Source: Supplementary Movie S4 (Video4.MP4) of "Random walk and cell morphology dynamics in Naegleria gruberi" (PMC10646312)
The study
The authors film single amoebae of Naegleria gruberi (strain NEG-M, axenic culture, no drug or genetic treatment) crawling freely on uncoated glass in liquid growth medium at 30°C, with no directional cue, and measure their movement and changes of shape.

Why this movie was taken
It is part of the basic description of protrusions and cell shape in a migrating cell. Phase contrast, 40x objective, no fluorescent marker; the paper says hyaline protrusions look dark, and calls a small bud-like bulge at the trailing end the "uroid". An automated stage followed the cell. The grey rectangle is the camera image, apparently repositioned according to the stage trajectory to show movement in the laboratory frame (stated for Movie S1); black is outside the image. One panel, one frame per second, printed clock 0 to 100 s. Scale bar 20 µm.

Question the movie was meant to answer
How do the cell's protrusions and overall outline change over time, and how do these changes relate to the direction in which the cell moves?

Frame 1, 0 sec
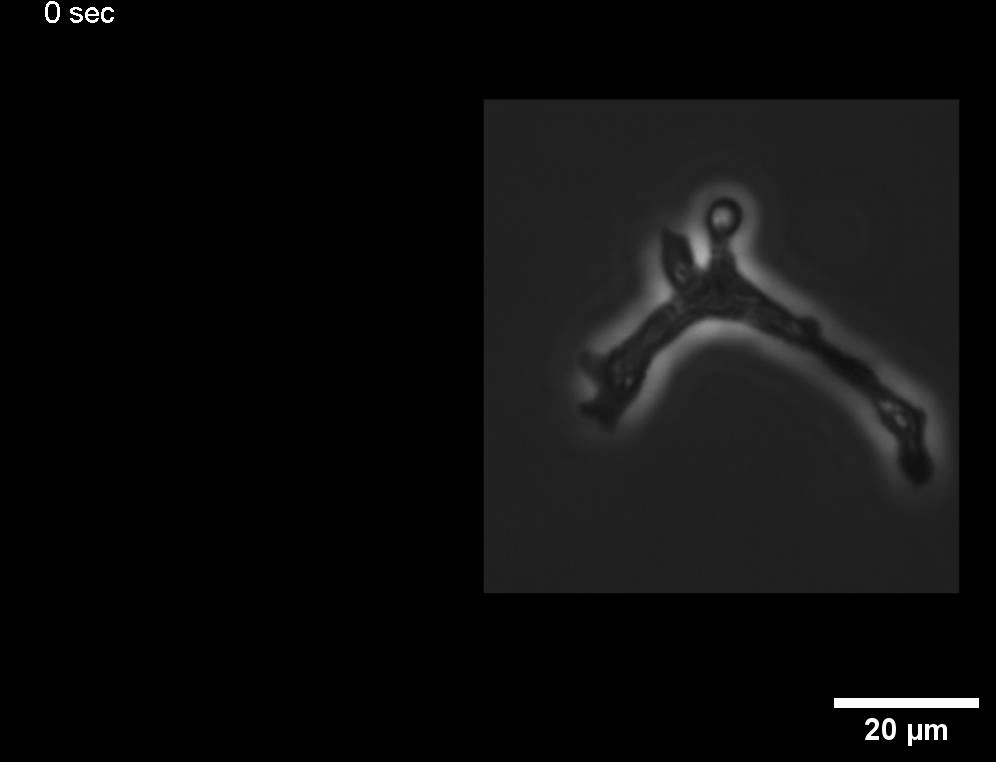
A Naegleria amoeba crawls by remodelling the actin cortex beneath its membrane, without help from microtubules, which it assembles only for mitosis (PMC9036621). Other work on N. gruberi finds that it pushes forward in two ways on glass: with actin-filled lamellar protrusions, and with rounded blebs whose membrane runs ahead of the actin (PMC13598255). Arp2/3-branched actin probably builds the first kind. Contraction could power the second, and Naegleria myosin II does contract isolated actin networks (PMC12139777). The cell has to concentrate growth in one region while the rest withdraws. With no external cue here, any direction it takes must come from competition among its own protrusions, which is what the movie can follow.

At this moment the cell seems divided between several possible fronts. Its body is drawn into two long, thin arms, roughly 25 and 40 µm, meeting at a bend. The shorter arm ends in small dark lobes and the longer in one dark, rounded tip, the look expected of organelle-poor hyaline cytoplasm. A stalked round knob about 5 µm across stands on the outer side of the bend and is probably the uroid, with a small paddle-like projection beside it. If so, the rear lies at the bend and the arms are rival leading extensions pulling apart. A still cannot show which tips are growing, and one arm could instead be a retracting remnant.

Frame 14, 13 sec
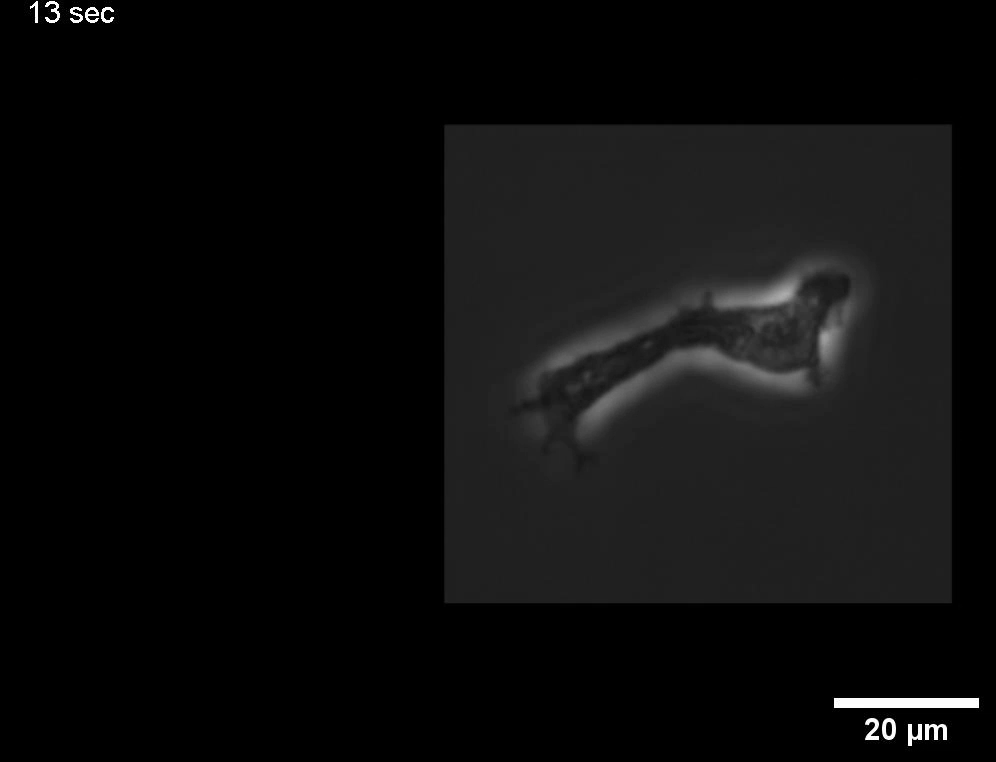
The amoeba is redistributing its cytoplasm among competing protrusions rather than pulling two arms apart. The longer arm's tip withdraws about 20 µm while granular cytoplasm swells the arm from the middle outward, most likely because cortical contraction and membrane tension draw the tip in. Yet this end does not simply become the rear. By 9 s a new dark, hyaline lobe emerges from the swollen arm's shoulder, and it grows as the old tip shrinks to a thin spike, so the growth site has probably switched.

The opposite arm's two lobes meet different fates. One swells until about 3 s, then stops and fills with granules from 5 s, so it is taken into the body. The other advances about 7 µm by 8 s, forks, and has since thinned to branched strands, either a stalled pseudopod or adhesive remnants. The cell has straightened and its middle has shifted only about 5 µm toward this arm, so it still has two rival ends.

My earlier reading of the knob as the uroid now looks doubtful: it darkened, reached sideways and was nearly resorbed, like a failed pseudopod that had lifted off the glass.

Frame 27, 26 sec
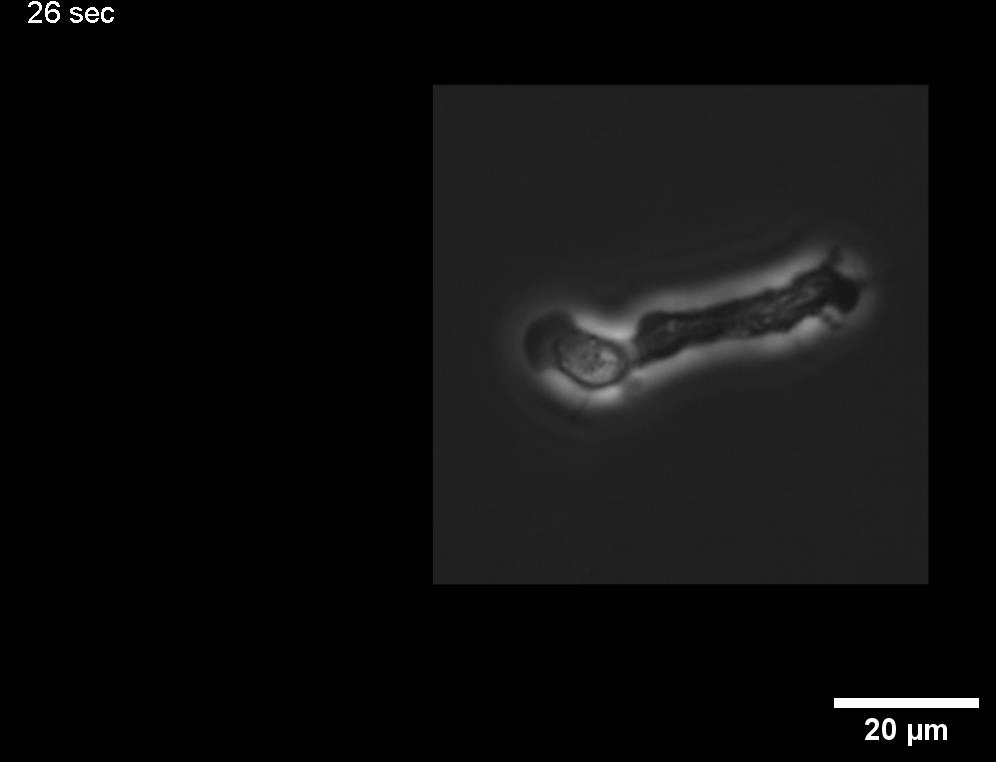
The amoeba still has no settled front, and its rival ends take turns. From 13 to about 22 s, the swollen arm's new hyaline lobe leads, advancing roughly 9 µm. It does so partly in a step: between 15 and 18 s a paler lobe spreads beyond a curved dark band that marks the earlier edge. The opposite end makes a small hyaline lobe from about 14 s, but this thins to a spike by 20–22 s while its branched strands dwindle. That end then rounds into a granular bulb about 10 µm long. The bulb's rising phase brightness suggests that it thickened or lifted off the glass, perhaps through cortical contraction and weaker adhesion.

The balance then tips back. After 22 s the leading end loses most of its gain, breaking into small dark lobes, while a broad hyaline lobe grows from the bulb's leftover spike, mostly between 23 and 26 s. The bulb keeps an unbroken dark rim behind this lobe. Membrane pushed off its cortex by pressure, as in Naegleria blebs (PMC13598255), would look like this. So would a thin actin-filled sheet in front of a thick bulb, and phase contrast alone does not decide.

By 26 s only a narrow neck appears to join the bulb to the body. Local cortical tightening is likely, although a twist or height difference could exaggerate it. The bulb looked like a trailing end, yet it can still make a front.

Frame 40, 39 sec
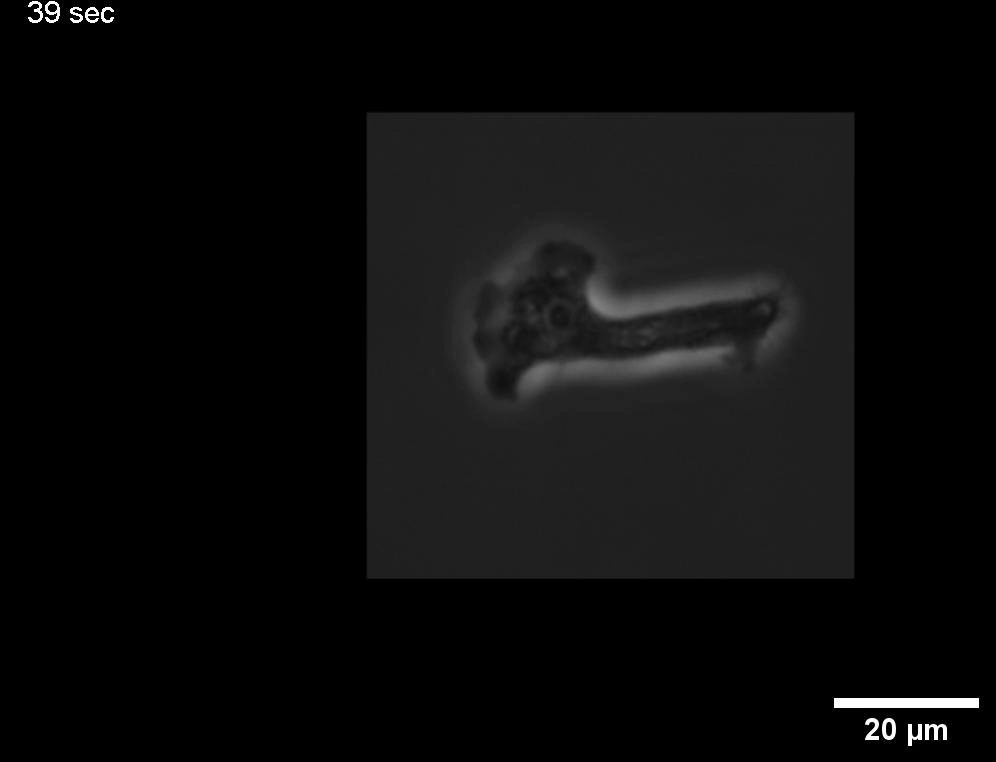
The amoeba now has a clear front and rear: the former bulb end leads and the other end is being drawn in. The bulb's lobe advances about 4 µm by 30 s, while the bulb flattens into dark cytoplasm and the narrow neck opens into a broad connection. This is consistent with renewed adhesion and cytoplasm flowing forward, so the neck was at most a transient constriction.

Forward progress then slows as the front widens to roughly 20 µm and splits into hyaline lobes facing different directions. Actin assembly probably continues at several competing sites, leaving the exact heading unsettled. A round body with a dark centre now lies behind the lobes, probably the nucleus with its nucleolus.

The opposite end retreats about 11 µm, probably through cortical contraction, and its lobes shrink to a tapered tail. It still extends a side projection from about 32 s, but this frays by 39 s without redirecting the cell. A small vesicle at its tip may be a contractile vacuole, though no filling-and-emptying cycle is seen.

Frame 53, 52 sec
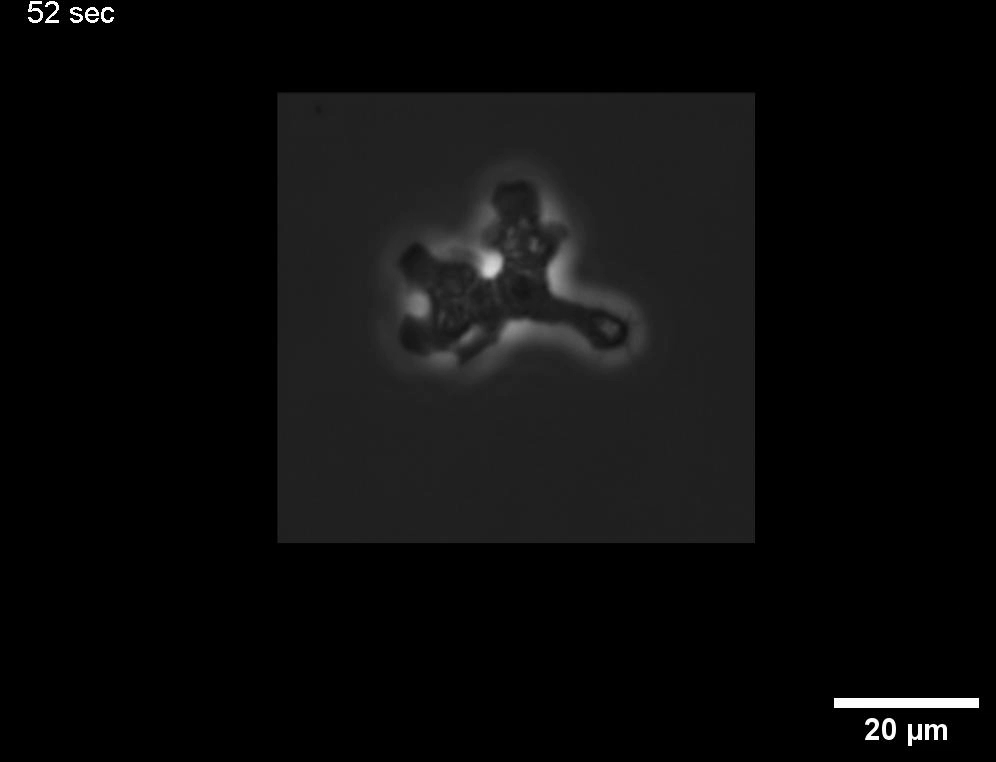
The amoeba now has a settled rear but an undecided front: it empties its tail while three forward protrusions are reduced to two branches. The tail tip barely moves until about 41 s, then speeds up to nearly 2 µm/s and withdraws about 22 µm in all. Its side projection is resorbed as it goes and fine threads radiate from its tip. This suggests that tip adhesions let go one after another while cortical contraction, probably with myosin II, drives cytoplasm forward.

The lobe at the front's lower corner stalls at once. It stays where it is until about 46 s, then is pulled inward and thins to a bare hyaline bar by 52 s. The other two protrusions each advance roughly 10 µm, and granular cytoplasm fills both behind hyaline tips. Competition continues within each. The upper branch forks around 43–46 s, and one lobe then leads while its partner shrinks to a side nub. The other branch's broad front splits into two lobes after 48 s. The probable nucleus, moving about 6 µm, sits where the branches meet, favouring neither.

The tail's bright centre widens from about 2 to 3–4 µm as the tip rounds into a thick knob. It could be a filling contractile vacuole, but a rounded, raised tip would also look bright in the middle, and no emptying is seen.

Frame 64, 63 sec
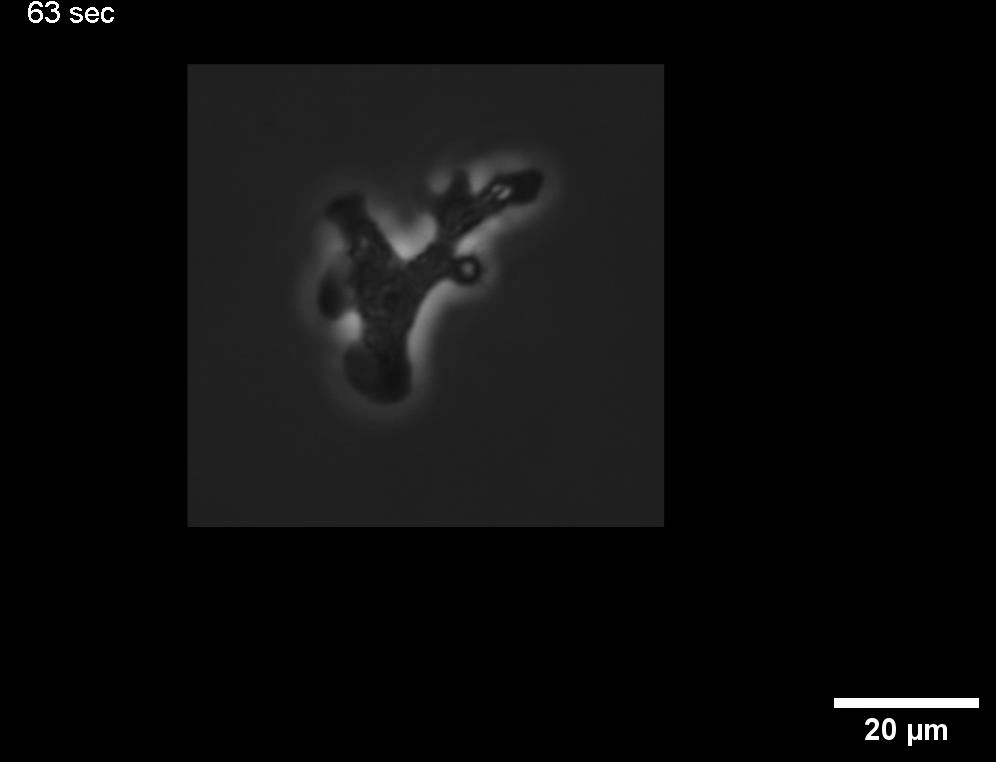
The amoeba is resolving its divided front: the body and probable nucleus commit to one branch, while the other is becoming a trailing arm. Until about 59–60 s both still compete, and the losing branch stretches about 7 µm. It then thins, its side lobe frays and its tip slips back about 5 µm as its cytoplasm probably drains toward the winner. The nucleus has already left the junction by 56–58 s, while that branch is still lengthening, and travels roughly 18 µm into the winning branch, probably carried by flow.

That branch is not unified either. The cleft between its two lobes deepens from about 5 to 9 µm by 56–58 s as their ends move roughly 10 µm in diverging directions. A new hyaline lobe partly fills the cleft by 61 s. The thin bar left by the failed third protrusion is taken back too, joined to the lower lobe by a hyaline sheet at 55–58 s. By 63 s this lower lobe ends in a broad hyaline front, the stronger of the two.

The old tail shortens to a stalked knob about 4 µm across, matching the described uroid. Its bright centre shrinks to about 2 µm yet becomes brighter as the knob rounds, which fits the phase optics of a rounded body better than a filling contractile vacuole.

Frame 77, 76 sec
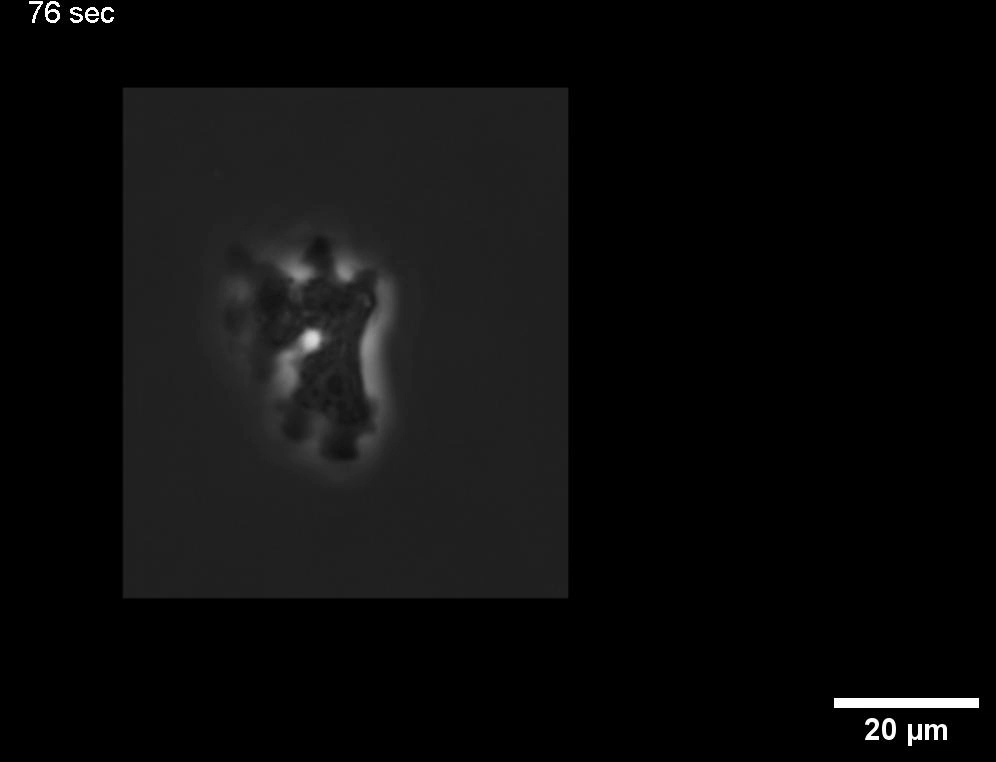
The amoeba consolidates around two neighbouring fronts and withdraws its older arms, becoming a compact body. The losing arm shortens by about 26 µm, fastest near 65–67 s at roughly 3 µm/s and slower afterwards, to a corner stub. A faint thread trails from its tip around 69–72 s. Together these suggest that adhesions release and cortical contraction, probably with myosin II, returns its cytoplasm to the body.

The broad lobe advances nearly 10 µm and receives the probable nucleus. The nucleus is lost among granules as it passes the branch's narrow neck, and its dark centre is clear inside the lobe by 72–73 s, about 12 µm from its place at 63 s. The lobe's edge then divides into smaller hyaline lobes. The small side lobe expands outward about 13 µm and fills with granules, so actin assembly probably persists there too. The remaining arm gains about 7 µm by 70 s but thins, then loses about 8 µm after 72 s: elongation did not secure it as a front.

The bright spot between the fronts is a narrowing outside cleft, traceable from 63 s, rather than a vacuole. The uroid-like knob merges into a corner of the body, which keeps a dark rim and a small bright centre, so no emptying is seen and its nature stays unresolved.

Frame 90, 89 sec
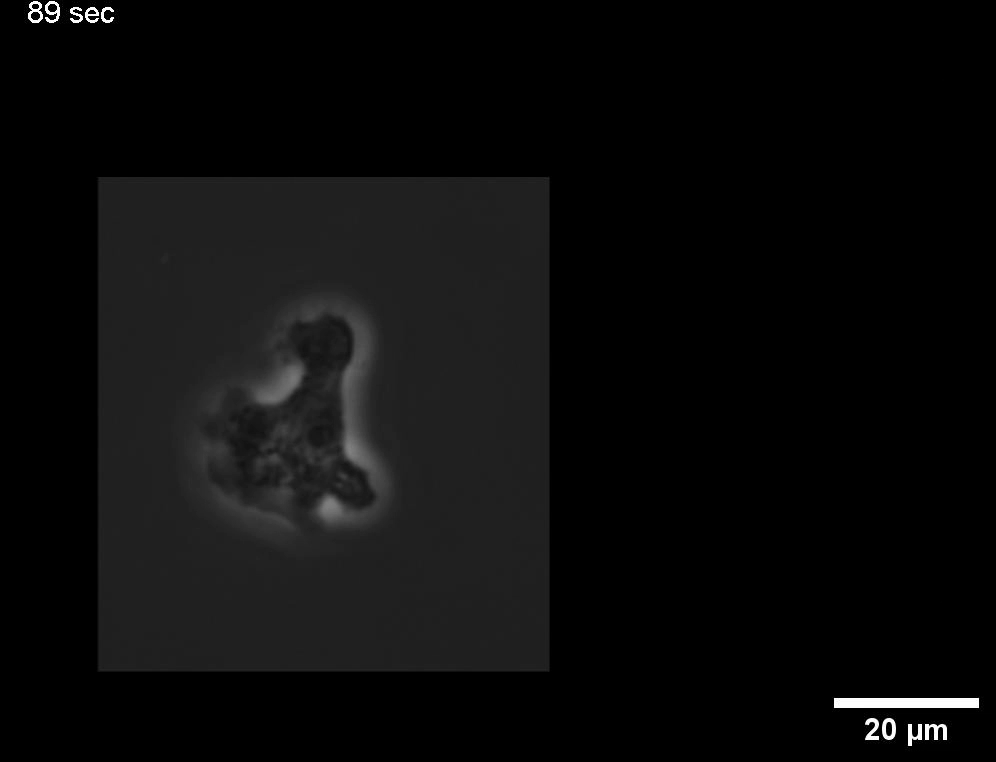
The amoeba resolves the contest between its two fronts: the nucleus-containing end wins, and the side lobe that filled with granules at 76 s becomes part of the rear. From 78 to 82 s the loser draws out into thin strands, one pointing away from the winning front. They break into dark tags by 85 s and are almost resorbed by 89 s, probably because cortical contraction pulls the body away while a few adhesions hold. The cleft reopens into a wide notch, so the compact shape was only transient. The rear rounds into a cap about 8 µm across and advances slowly, about 6 µm.

The winning front then turns. One corner reaches its limit by 82 s and stays put, narrowing into a granule-filled stub, a stalled pseudopod. Its neighbour spreads about 10 µm sideways and forward into a broad, thin hyaline margin, where actin assembly is probably strongest. The probable nucleus follows by about 7 µm. Reorientation again comes from choosing among existing lobes.

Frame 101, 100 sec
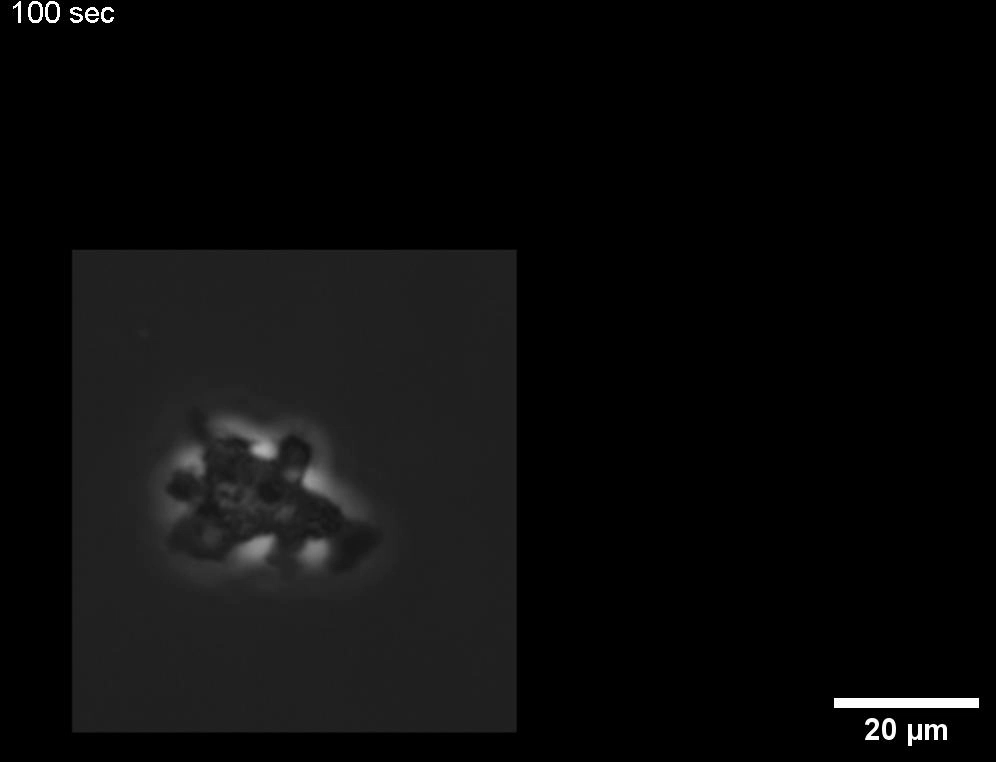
The amoeba ends the film with a clear rear but no single committed front. Its rear cap advances about 17 µm, roughly 1.5 µm/s, while the leading margins gain only 5–6 µm, so the cell shortens from about 29 to 19 µm and widens from about 23 to 29 µm. Cortical contraction, probably with myosin II, likely drives cytoplasm forward, and the probable nucleus follows by about 10 µm. The cap shrinks to a stalked knob 4–5 µm across. Like the knob the old tail left at 63 s, it forms at a trailing end, and it now sits directly opposite the advancing margins, so it fits the described uroid well.

The broad hyaline margin scallops by 93–94 s and divides into separate lobes by 96–98 s, presumably because actin growth or membrane advance persists only in patches. Small side projections accompany them.

The corner I called stalled was only paused: its cleft is bridged by hyaline cytoplasm around 96 s, then a hyaline lobe emerges there by 98–100 s. Two widely separated lobes now compete, leaving the next heading open.

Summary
A Naegleria amoeba steers by making several hyaline protrusions, filling some with granular cytoplasm and withdrawing the rest. Other work shows that this species crawls on glass with both actin-filled protrusions and blebs (PMC13598255), and that its myosin II contracts isolated actin networks (PMC12139777). Myosin II therefore probably drives retraction, but neither actin nor myosin is visible here.

From 0 to 26 s two rival ends alternate. One tip withdraws, a new lobe replaces it, and the bulb at the opposite end starts a front, while the cell as a whole moves little, about 0.3 µm/s. By 39 s that bulb end leads. The former front becomes a tail that retracts about 22 µm by 52 s, while one protrusion at the new front fails and the other two grow into branches. The probable nucleus enters one branch by 63 s, and the other withdraws about 26 µm by 76 s. From 78 to 89 s the nucleus-containing end wins and the cell turns. By 100 s the rear has caught up, and the shortened, widened cell again has competing lobes. Net displacement is roughly 70 µm, assuming the frame repositioning is accurate.

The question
The movie answers it partly. The outline changes from a bent, two-armed form (0 s) to a rod with a bulb (26 s), a branched form with a tail (52 s), a compact body (76 s) and a wide, lobed cell (100 s). Direction follows the protrusion that is kept and filled: the bulb end between 26 and 52 s, the branch that takes the nucleus between 52 and 76 s, then the nucleus-containing end to 100 s. Elongation alone does not predict heading. The longest shapes, before 26 s, give little net movement, about 8 µm, whereas the cell later covers roughly 1 µm/s, and stretched arms at 59 and 70 s later withdraw. The front often splits, whereas the rear is usually a single tapered or rounded end. One cell and rough outline measurements leave the relationship descriptive.

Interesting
The probable nucleus leaves the junction by 56–58 s, while the losing arm is still lengthening, and enters the winning branch by 63 s, before that arm's fastest retraction at 65–67 s. Nuclear entry could help commit the cell or merely follow cytoplasmic flow. The timing is fairly clear, the cause unknown. A live nuclear dye with granule tracking in many cells would test whether nuclear position predicts the winner beyond flow.

Long arms retract in bursts of about 2–3 µm/s after slow phases (41–52 s, 65–67 s), with fine threads at their tips. Adhesions may fail suddenly under tension; I am moderately confident of the pattern, less of the mechanism. Interference reflection microscopy, less adhesive glass and a validated myosin inhibitor would separate adhesion from contraction.

A necked, phase-bright bulb becomes the front (22–30 s), and a paused corner protrudes again (98–100 s). Stalled regions apparently remain competent to lead. The bulb's lobe spreads ahead of an intact dark rim, which hints at a bleb, but this view cannot rule out actin-driven growth. Fixing and staining the same cell with phalloidin at such a stage, as done in PMC13598255, would distinguish them; Arp2/3 inhibition and altered osmolarity could then test the cause.

